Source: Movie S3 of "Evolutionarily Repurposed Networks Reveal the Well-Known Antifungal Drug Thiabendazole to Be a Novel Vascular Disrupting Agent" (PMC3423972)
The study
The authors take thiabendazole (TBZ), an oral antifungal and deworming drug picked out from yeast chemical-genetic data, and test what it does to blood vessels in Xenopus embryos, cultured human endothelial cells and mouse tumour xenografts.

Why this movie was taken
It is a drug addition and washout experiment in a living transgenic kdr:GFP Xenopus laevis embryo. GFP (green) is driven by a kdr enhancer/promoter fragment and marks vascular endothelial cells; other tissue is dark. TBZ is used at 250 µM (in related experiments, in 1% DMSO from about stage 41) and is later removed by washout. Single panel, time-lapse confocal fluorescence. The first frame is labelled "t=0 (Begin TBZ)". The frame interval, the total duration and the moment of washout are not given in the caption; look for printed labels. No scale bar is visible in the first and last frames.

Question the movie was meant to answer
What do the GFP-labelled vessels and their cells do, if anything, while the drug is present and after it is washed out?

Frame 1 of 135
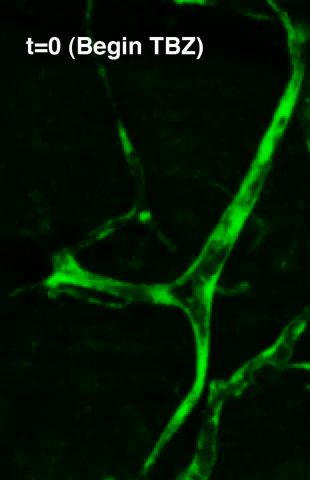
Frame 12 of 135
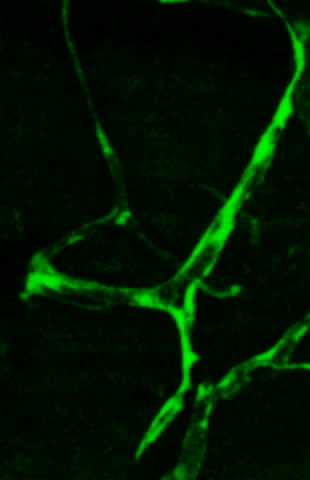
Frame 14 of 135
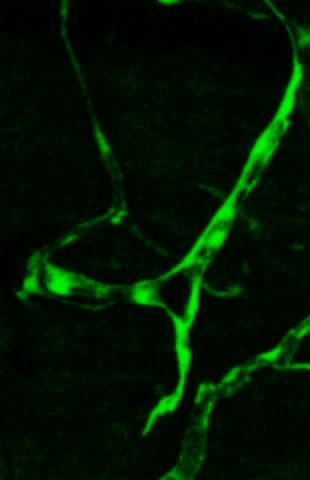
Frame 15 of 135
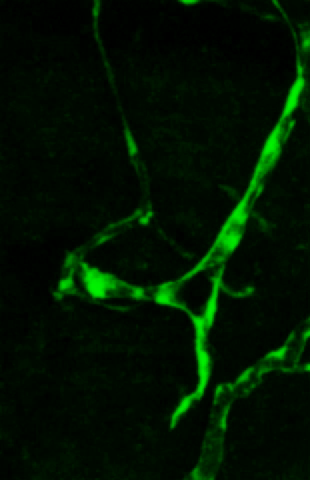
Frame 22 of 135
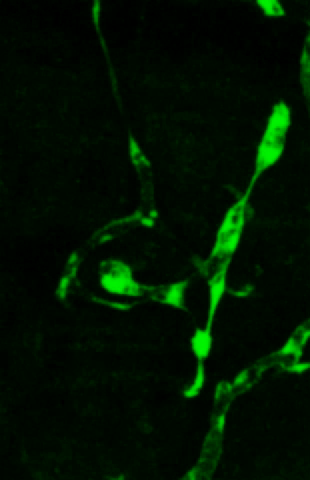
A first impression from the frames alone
A sprout vanishes to a single spot under TBZ, then reappears at the same place with much the same hooked shape. Seen: before and early in drug the sprout is a curved stalk with a bright bulbous tip (1-23). The stalk fades (27) until only a separate tip spot remains (29-51). From 54 a curved thread again joins spot and trunk, and by 66-81 the hook with bright tip closely resembles the original. Inference: the tip probably stayed anchored by a thread below detection, and cytoplasm refilled it. If so, retraction under TBZ drains sprouts without erasing their path, giving the vessel a physical memory.

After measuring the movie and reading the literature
A vessel sprout fades, then refills in place
When a drug makes frog blood vessels pull back, one small hooked side sprout (1 of 3 followed in one embryo) dims to a bright tip with a faint strand that stay in place, and after the drug is washed out it brightens again along the same curve.

Thiabendazole makes new frog vessels pull back and their cells round up; washing it out lets them spread again. The question was whether one small hooked sprout beside the trunk vanishes to a spot and then re-forms in place.

What came out against the strongest reading comes first. A thread running unbroken to the trunk is not shown at the end of drug treatment: tested against the haze on both sides, the base of the stalk stood out in only 4 of 7 images from frames 28-34, failing in 32-34 and again in 45. Refilling from the trunk is also uncertain. The base reaches half its recovery 3-6 frames before the rest, but it has no clear lead at one quarter or three quarters of recovery.

What remains is real. In this one sprout the stalk dims about fivefold while the tip stays bright. The outer strand stays above both flanks in 7 of 7 images near the tip and 6 of 7 in the middle. From about frame 25 the tip keeps its place beside a faint streak, with some scatter, even across a stage jump. A strand is seen again by frames 46-48, and the recovered hook lies within 2 pixels of the old curve. A thin vessel elsewhere did not dim over frames 19-33, so general bleaching or defocus is unlikely. Eleven of the apparent spot-only frames are one held image.

The best explanation is a residual process that was refilled, at 0.65; a break at the base followed by rejoining stands at 0.27. Cytoplasmic flow, adhesion of the tip and a matrix track are untested, and a membrane marker, matrix stain and laser cut would be needed.

The wider claim of path memory is not supported. Of three small side sprouts, one refilled, one never fully disappeared and one did not return, and the main branches regrew on other courses. Neither other movie has a washout, so repetition cannot be tested; a control spur persisted in the frames viewed.

The paper reports reversible disassembly in general. Its Figure 6A shows this hook present, not evident and present again, without comment. The nearest known result is that retraction fibres keep a memory of shape in dividing cultured cells; recovery of thinned vessels, rather than of empty sleeves, is also known. What is left is one time course in a living embryo: a modest new case of a known kind.

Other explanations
A) The thread parted at its base, leaving a tip and outer strand; a protrusion from the trunk then rejoined it, by a track or by chance. For: base not above haze in frames 32-34 and 45; half-rise earliest at the base (which fits A as well as refilling). Against: base above both flanks again in 46-50 (5/5, only 12 against 10 in 49), outer strand always there. Probability 0.27. B) Focus change, bleaching or scaling: thin vessel steady over 19-33, tip bright while stalk falls, though a local change of focal depth under the hook cannot be excluded from a projected movie. Probability 0.05. C) A different sprout arising nearby: fixed tip and centreline match; 0.02. D) A passing bleb: one round body at 50-58 is separate, well below the hook; 0.01.

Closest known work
Nearest, PMC7614879 (passages opened): rounding cells keep retraction fibres that act as a physical memory and guide respreading into the old footprint. Same principle; differs in being mitosis in cultured cells. PMC6863948 (passages opened): after anti-angiogenic treatment stops, thinned vessels that keep endothelial cells recover while empty sleeves are not reused; same contrast of thinned versus lost, but whole vessels in cornea after 30 days; it cites Mancuso 2006 for sleeve reuse (not opened). PMC3655287 (passages opened): endothelial islands on collagen IV tracks after regression in rat mesentery, close to rival A; fixed tissue. PMC10165398 (abstract only): interphase rounding forms retraction fibres. PMC3423972 (source, opened): reversible disassembly only. Left as new: the time course of one vessel sprout doing this in a living embryo during drug and washout.

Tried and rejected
My first null, on the empty side only, overstated thread continuity; the two-flank test removed it at the base for frames 32-34 and 45. Base-first refilling was narrowed to the half-rise only. Bleaching, stage drift (one jump at frame 34), held frames, a new sprout and a bleb were tested and found unlikely. General path memory rejected on a one-point, approximate overlay. Ten searches of titles and abstracts found no report of a vessel sprout refilling along a residual thread; limited search.

